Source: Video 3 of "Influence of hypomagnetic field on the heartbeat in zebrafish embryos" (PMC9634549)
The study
The authors raise wild-type (AB strain) zebrafish embryos at 23°C either in the natural geomagnetic field (51.7 µT) or in a hypomagnetic field (about 0 µT, made with Helmholtz coils), under a 16 h light/8 h dark cycle or constant light. They follow survival, body form and heartbeat.

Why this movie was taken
It belongs to a set of supplementary videos that illustrate the development of individual fish, most likely from the hypomagnetic group. The file has no descriptive caption or label, so the magnetic condition, lighting, age and individual are not certain. It is a single greyscale transmitted-light view with no fluorescent marker; dark and light tones are natural contrast. The heartbeat recordings in the paper were made without anaesthetic, with a monochrome camera at 100 frames per second; whether this file keeps that rate is not stated. No clock or scale bar is printed.

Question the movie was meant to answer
What is the body form of this fish, and what movement, including any of the heart or blood, can be seen in it?

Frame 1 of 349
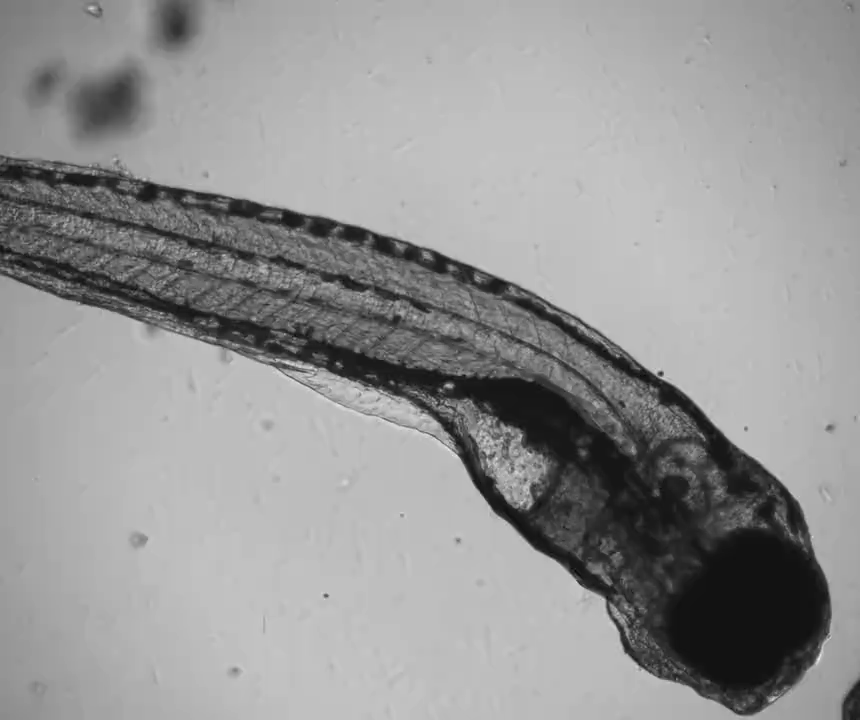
This is a hatched zebrafish larva lying on its side, old enough for its main organ systems to be in place. The retina is fully pigmented, the ear behind it has begun to partition into semicircular canals, and chevron-shaped muscle blocks fill the trunk around the notochord. Melanophores have settled into dorsal, lateral and ventral stripes, with a dense cap over the gut and the swim bladder region, where no clearly inflated bladder can be made out. The pale granular belly pocket is probably remaining yolk or gut, with the thin ventral fin fold behind it.

In zebrafish, the two-chambered heart lies beneath the throat, just ahead of the yolk and liver. It drives blood through the gill arches into the dorsal aorta under the notochord, and the blood returns through the cardinal veins. Near-zero magnetic field is being tested for effects on this rhythm and on body form, though this fish's treatment is uncertain.

The body axis arches, with the head and front trunk bent ventrally. This could be a developmental curvature or a held posture. No grossly swollen pericardium is evident, but pigment and overlying tissue obscure the heart. One frame cannot show beating or flow, and blurred particles outside the fish could drift without any circulation.

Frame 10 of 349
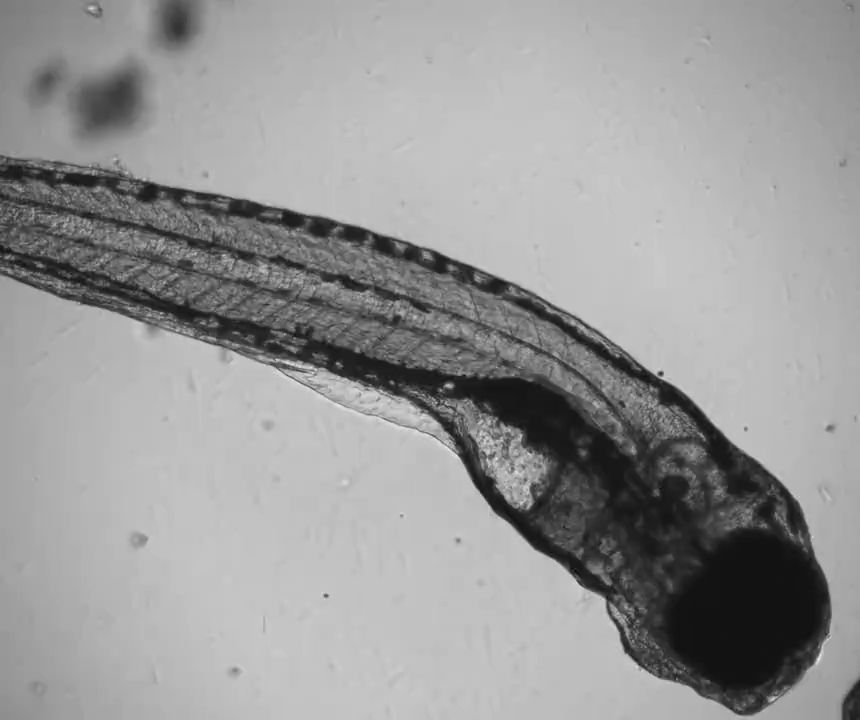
The larva already circulates blood while its body holds still. Just beneath the notochord, in the dorsal aorta, fine dark and pale texture made by packed blood cells shifts tailward by roughly half a muscle block over these nine frames. Coarse compression updates the image in steps, so only the net shift can be trusted, not the speed at each moment. Tailward is the direction expected in this artery, which carries blood from the gill arches to the trunk.

If the file keeps the 100 frames per second of the paper's recordings, the interval lasts only about 0.09 s, a fraction of one beat in a larva kept at 23°C. The region between liver and throat, where the heart should lie, shows no chamber contraction that can be separated from the stepwise updating.

The arch of the trunk, the eye, the ear and the muscle blocks keep their positions, so the axial muscle makes no twitch or swimming stroke. The unchanged bend is consistent with a fixed curvature, but so short a stretch cannot rule out a held posture.

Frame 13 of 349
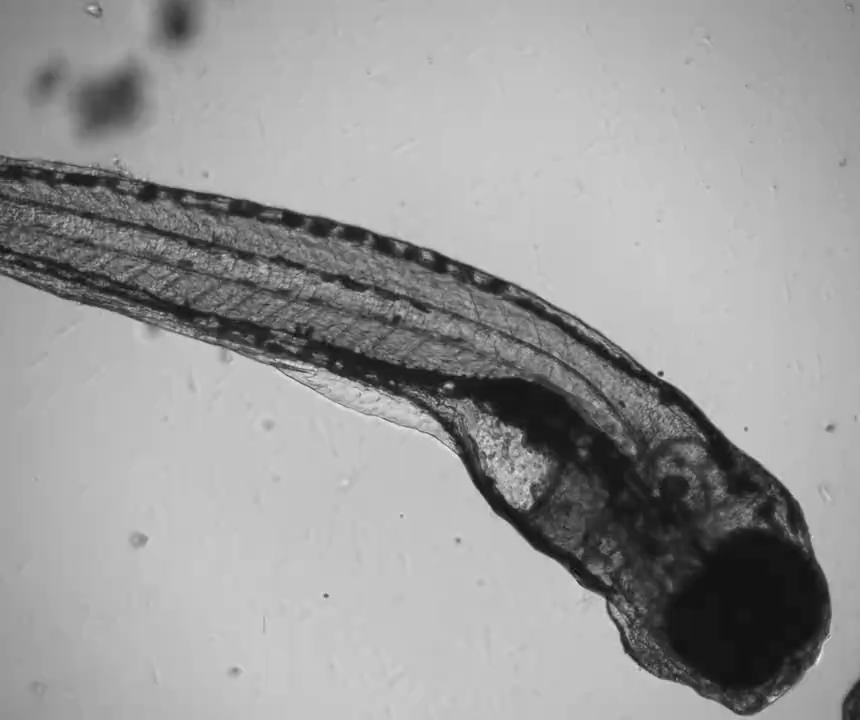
The larva stays at rest, with no visible twitch of the axial muscle or change in the ventral bend, and the jaw and gill region makes no clear breathing movement. The grey, lobed tissue just ahead of the pale belly pocket is probably liver. The small translucent patch between it and the throat is therefore the likeliest place to see the heart.

These frames cannot show whether that patch is beating or blood is flowing, because compression leaves the tissue detail almost unrefreshed from one frame to the next. The blood texture in the aorta, which had moved tailward by the last note, stays in place for the same reason, so its stillness is no sign of a pause in the circulation. The slight brightening of the patch is shared by the whole field and says nothing about a chamber. Three frame steps would be about 0.03 s at the paper's recording rate, less than a tenth of a normal beat.

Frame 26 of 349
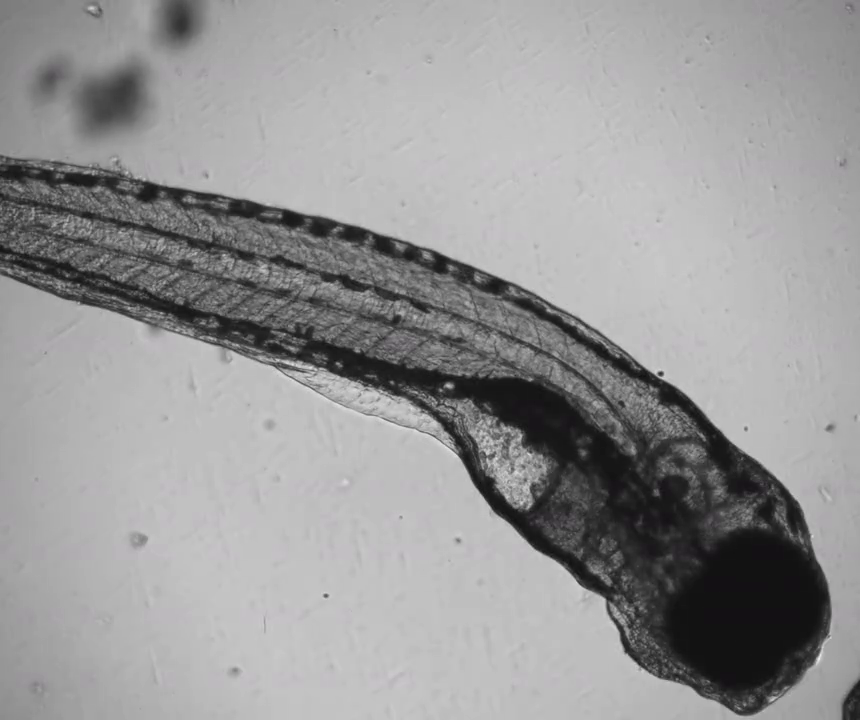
The larva's blood keeps moving tailward in the dorsal aorta, but slowly. Once the image refreshes, the cell texture beneath the notochord covers well under one muscle block over the interval and is slowing toward its end. An artery slows like this between heart contractions, when its elastic wall keeps pushing blood on while the ventricle refills.

The likely heart, the translucent patch between liver and throat, begins to shift in fine detail over the last few frames, after the rest of the interval shows no contraction. This is probably the atrium starting to move, though the chambers cannot be outlined. The brighter look of its pale compartments around the middle of the interval is shared by the whole field, including the water, so it should not be read as a change in blood content.

The trunk bend, ear, eye and jaw stay in place, so the swimming muscles remain at rest. At the paper's recording rate the interval spans about 0.13 s, less than one beat.

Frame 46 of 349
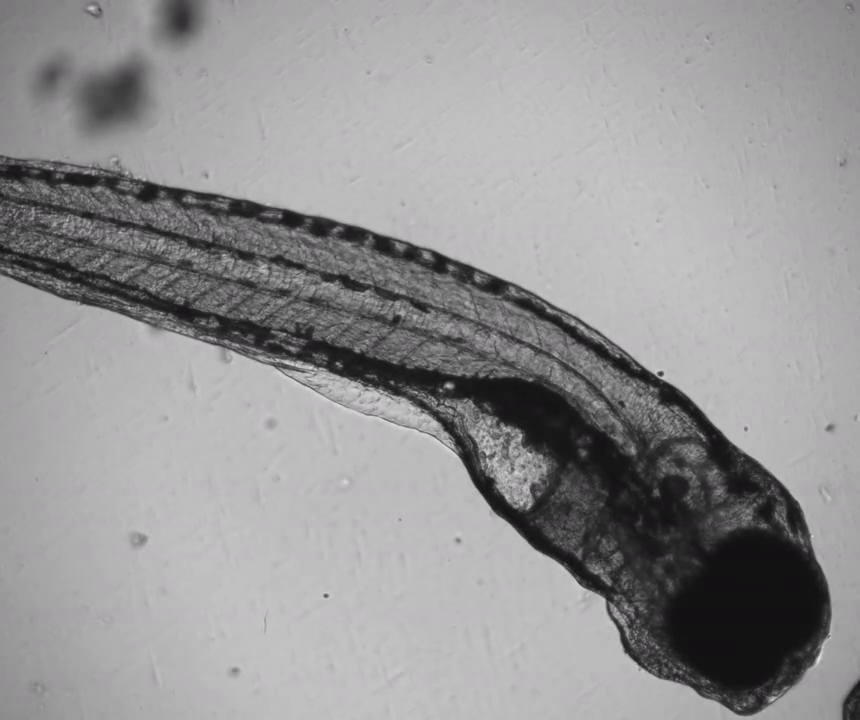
The heart contracts and drives a pulse into the aorta. The translucent patch between liver and throat starts to change at about frame 29, holds an altered shape from roughly frame 33 to 41 and has largely returned by the end. As it holds, blood in the dorsal aorta speeds up. The cell texture beneath the notochord moves tailward at some 4 muscle blocks per second early in the interval and about 10 by frames 38 to 41, taking the paper's recording rate. The pulse follows the start of the chamber movement by less than a tenth of a second, the order expected when a ventricle ejects through the gill arches into the trunk artery.

The tone changes in the pale compartments are therefore part of a contraction. I cannot outline atrium and ventricle separately, but the chamber change and the arterial pulse together show that the patch is the working heart.

The trunk muscle stays at rest and the ventral bend is unchanged.

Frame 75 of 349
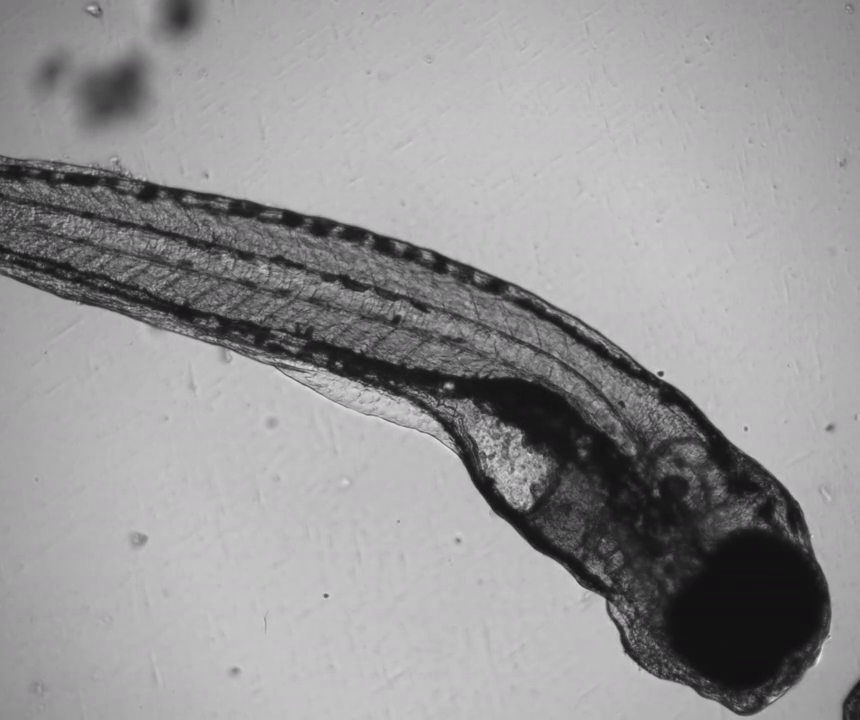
The heart relaxes and refills while the arterial pulse dies away. In the dorsal aorta, beneath the notochord, the blood cells keep moving tailward but slow from about 9 muscle blocks per second to about 3 by the end, taking the paper's recording rate. Flow never clearly reverses, as expected if the stretched artery keeps pushing blood on and the valves at the heart's outlet hold.

Between liver and throat, the chambers change little through most of the interval, then begin to shift at about frame 74. The slow return of their pale compartments is probably filling, with blood arriving from the veins.

A second stream runs below the aorta along the ventral pigment stripe, and its cells travel toward the head, more slowly and with a gentler pulse. This is probably the posterior cardinal vein, returning blood to the heart.

The axial muscle stays at rest for what would be about 0.3 s, and the melanophore stripes keep their outline, as pigment moves within these cells far more slowly.

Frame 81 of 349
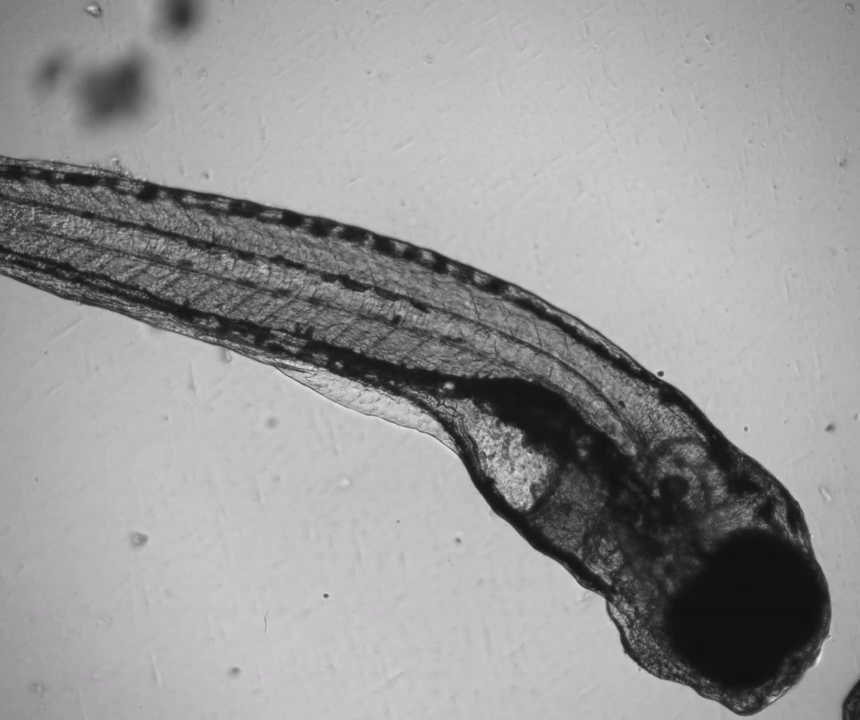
The heart begins its next contraction. Between liver and throat, the pale facets draw within a rounder, better-defined dark outline, and the neighbouring ventral body wall starts to be drawn in very slightly. Blood in the dorsal aorta answers within these few frames. Its tailward flow has been slowing to its lowest speed since the last pulse, about 2 muscle blocks per second at the paper's recording rate, and more than doubles by the end.

The previous contraction began at about frame 29 and this one at about frame 75, so one beat lasts roughly 46 frames. At 100 frames per second that is 0.46 s, or about 130 beats per minute. Zebrafish embryos at 28°C average nearly 200 and slow as the water cools (PMC7005164), so this rate is reasonable at 23°C.

The axial muscle stays at rest, so the local change is not body movement.

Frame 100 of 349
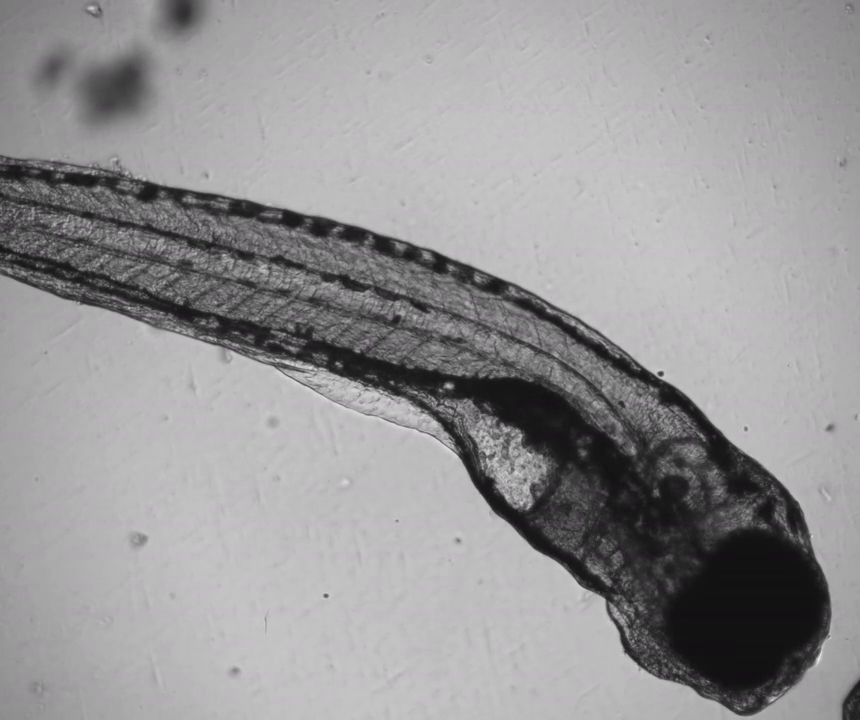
The heart finishes its contraction and relaxes. Between liver and throat, the rounded dark outline persists through roughly the first third of the interval, then the pale facets spread out again, much as they lay before the beat. The contracted state lasts about 0.1 s at the paper's recording rate, which is reasonable for ventricular systole.

The dorsal aorta carries the resulting pulse. Tailward flow peaks near frame 86, at about 11 muscle blocks per second, and has halved by the end as the ventricle relaxes and stops ejecting. Peak speed comes just as the chamber ends its contracted plateau, so the wall change and the arterial pulse belong to one beat.

In the ventral trunk vein, blood keeps moving toward the head at a quarter to a half of the aortic speed. The liver border and ear hold their positions and the axial muscle stays at rest, so these movements are driven by the heart and not by swimming.

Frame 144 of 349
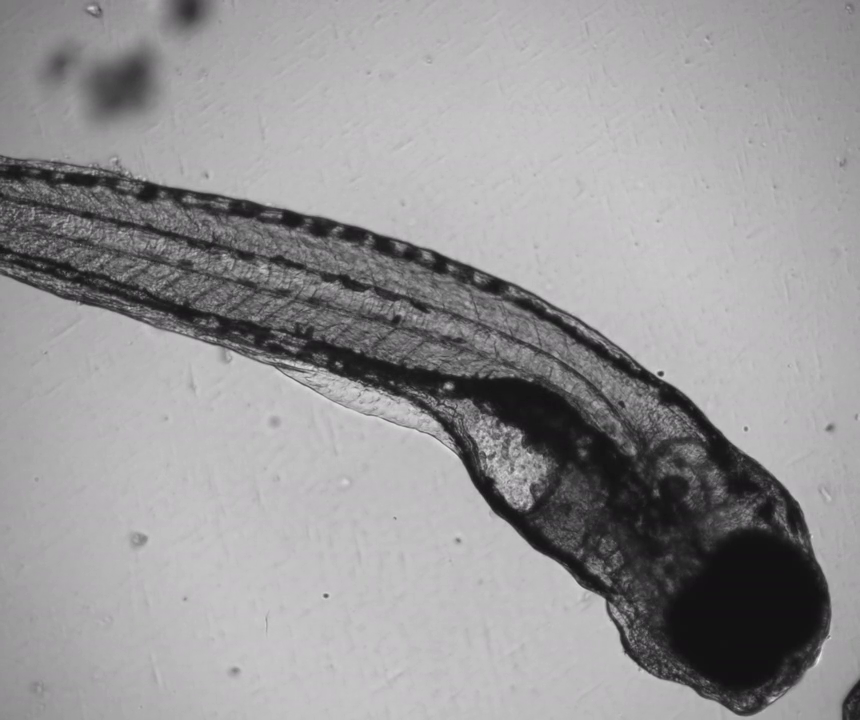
The larva's heart completes a pause and another contraction while the swimming muscles stay at rest. Between liver and throat, the facets remain loose until about frame 120, are contracted by roughly frame 125 to 132 and relax again by about frame 140. Blood in the dorsal aorta falls to its slowest near frame 121, then rises to about 12 muscle blocks per second at the paper's recording rate, and is slowing by the end. This is the third arterial pulse, again close to 45 frames after the last, so the rhythm looks regular.

The ventral trunk vein runs headward more steadily. In vertebrates, the passage through capillaries smooths the arterial pulse, and any ripple left in the veins also reflects the filling heart.

The chevron muscle blocks, notochord and ventral bend hold their positions for about 0.44 s. Larval zebrafish typically swim in brief bouts separated by pauses, so this fits an ordinary pause, though it doesn't show that the fish can respond.

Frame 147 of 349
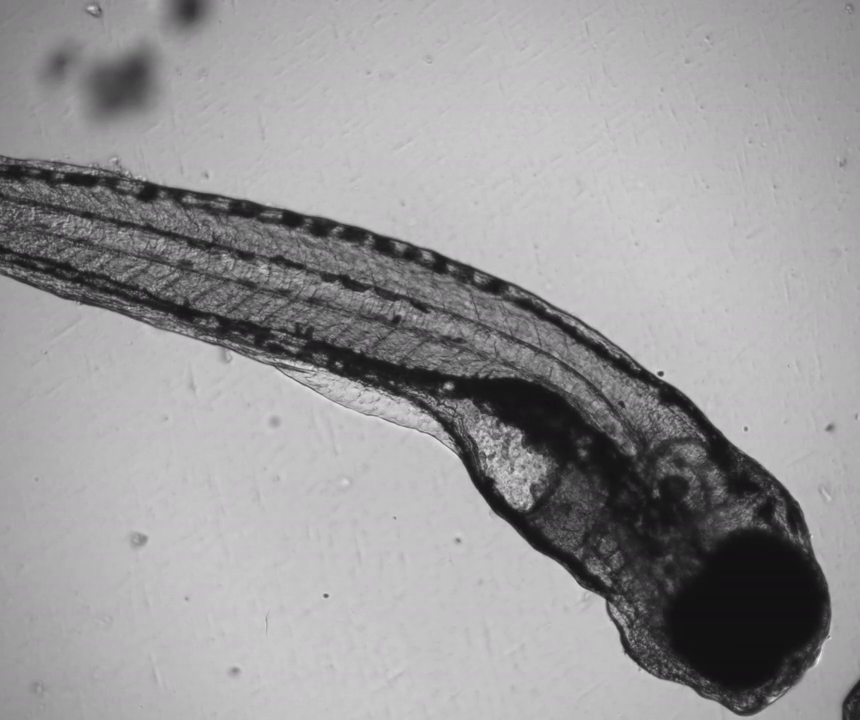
The heart is in its pause between contractions, while blood ejected by the last beat still runs along the aorta. Over these three frame steps the cell texture beneath the notochord moves tailward by about a quarter of a muscle block and slows slightly. The artery is therefore still emptying toward the tail.

Between liver and throat, the pale facets stay divided by the same dark lines and no wall squeezes inward. At the paper's recording rate this is about 0.03 s, and a filling chamber would move little in that time.

The facets keep much the same arrangement, so part of this net may be fixed tissue lying over the heart, with the chamber changing the light behind it. That is a guess, but it would explain why the contractions appear as shifts in tone and sharpness more than as a wall moving in and out. The swimming muscles and jaw remain at rest.

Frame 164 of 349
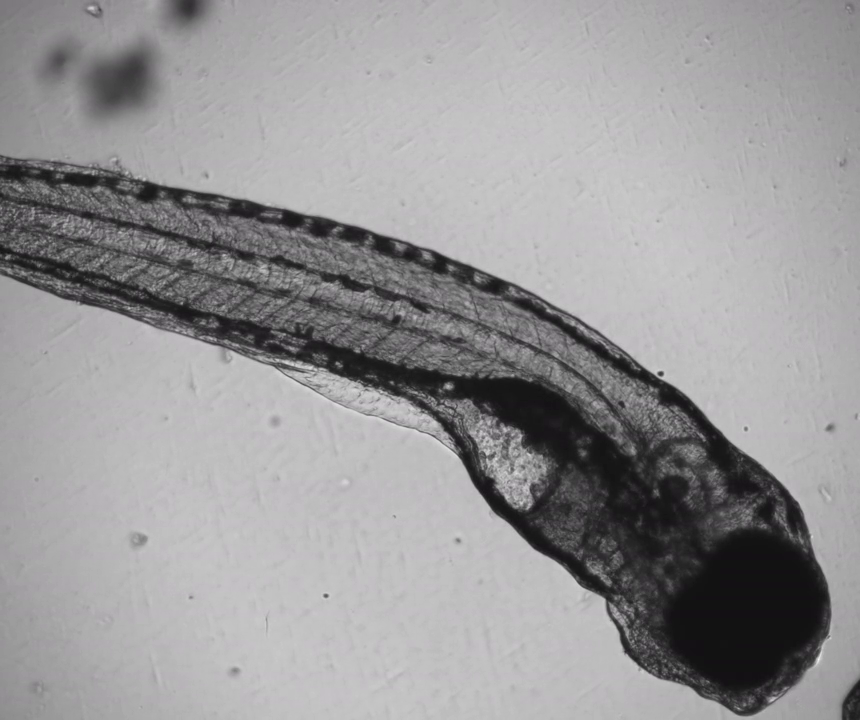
The heart rests and fills through most of this interval, and the aorta runs down toward its slowest flow. Blood beneath the notochord still moves tailward by about one muscle block, but slows steadily from about 7 to 5 blocks per second at the paper's recording rate, as an artery does late in the pause between beats.

The likely heart, between liver and throat, makes no full contraction. Its side facing the liver starts to shift in the last few frames. This is probably the atrium beginning the next beat by pushing blood into the ventricle, though the chambers cannot be outlined. The dimming of the facets in the second half is shared by the whole field, so it is not a compact phase of the heart.

A blood cell can also be followed in a thin vessel that crosses the notochord, creeping ventrally at well below one muscle block per 0.1 s. The direction suggests an intersegmental vessel draining toward the vein. The axial muscle remains at rest.

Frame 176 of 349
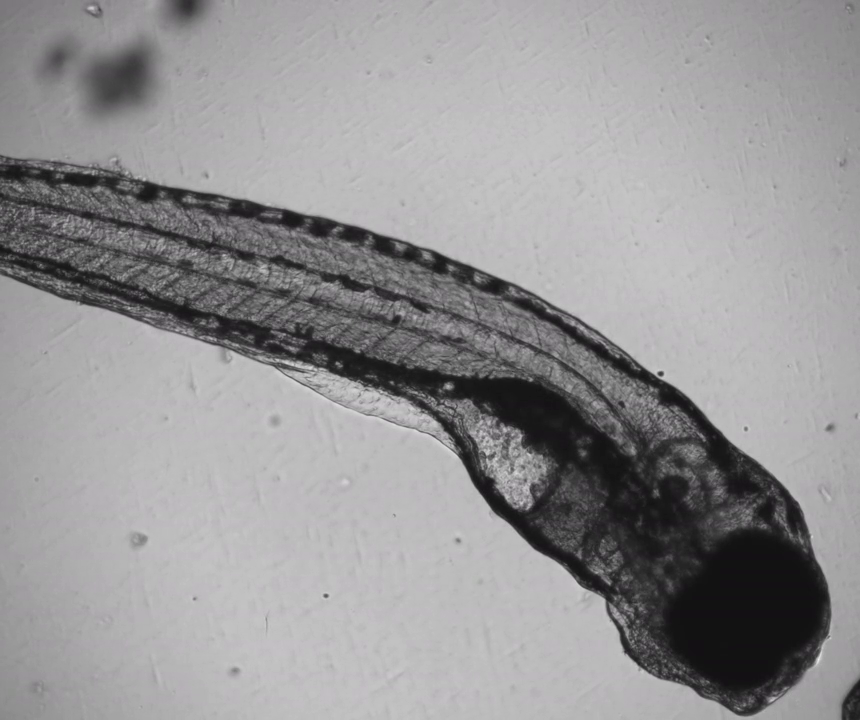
The heart contracts again. Over roughly the second half of the interval the pale facets between liver and throat become more confined and a dark curved band sharpens along the side facing the liver. Movement appears first on the liver side and reaches the tissue nearer the throat a few frames later. This is the order expected when an atrium empties into a ventricle that then ejects toward the gills, although I infer the chambers from position and timing.

The dorsal aorta confirms the ejection. Blood beneath the notochord is near its slowest at frame 167, about 4 to 5 muscle blocks per second at the paper's recording rate, and reaches some 13 by frame 176, a threefold rise in less than 0.1 s. So steep an upstroke is produced by an actively contracting ventricle.

The ear and belly pocket keep their positions and the axial muscle stays at rest, so the trunk muscles do not push the blood.

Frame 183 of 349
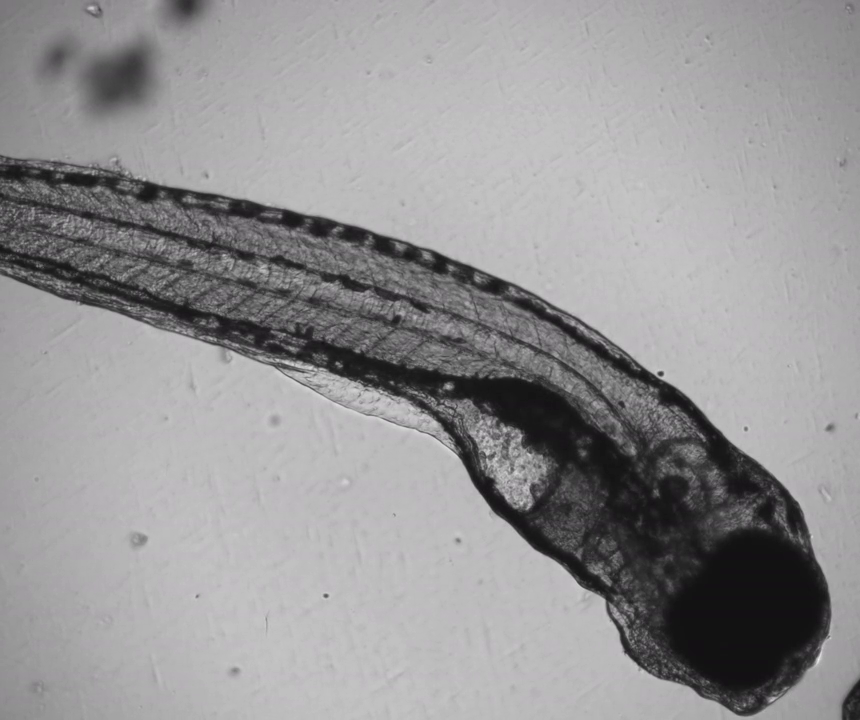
The ventricle reaches the end of its ejection. Blood in the dorsal aorta is at its fastest near frame 177, about 14 muscle blocks per second at the paper's recording rate, and has slowed by about a fifth at the end. The dark band facing the liver, between liver and throat, softens over the same frames, so the chamber is probably beginning to relax.

The pale belly pocket holds still: its granules and its border with the liver keep their arrangement, so the beat does not visibly jolt it. The nearest part of the liver and the skin over the heart do move slightly with each beat, as expected for tissue in contact with the chambers. No gut contraction wave crosses the pocket, which is uninformative because intestinal waves in larval zebrafish take seconds. This stillness cannot settle whether the pocket is yolk or gut. The axial muscle remains at rest.

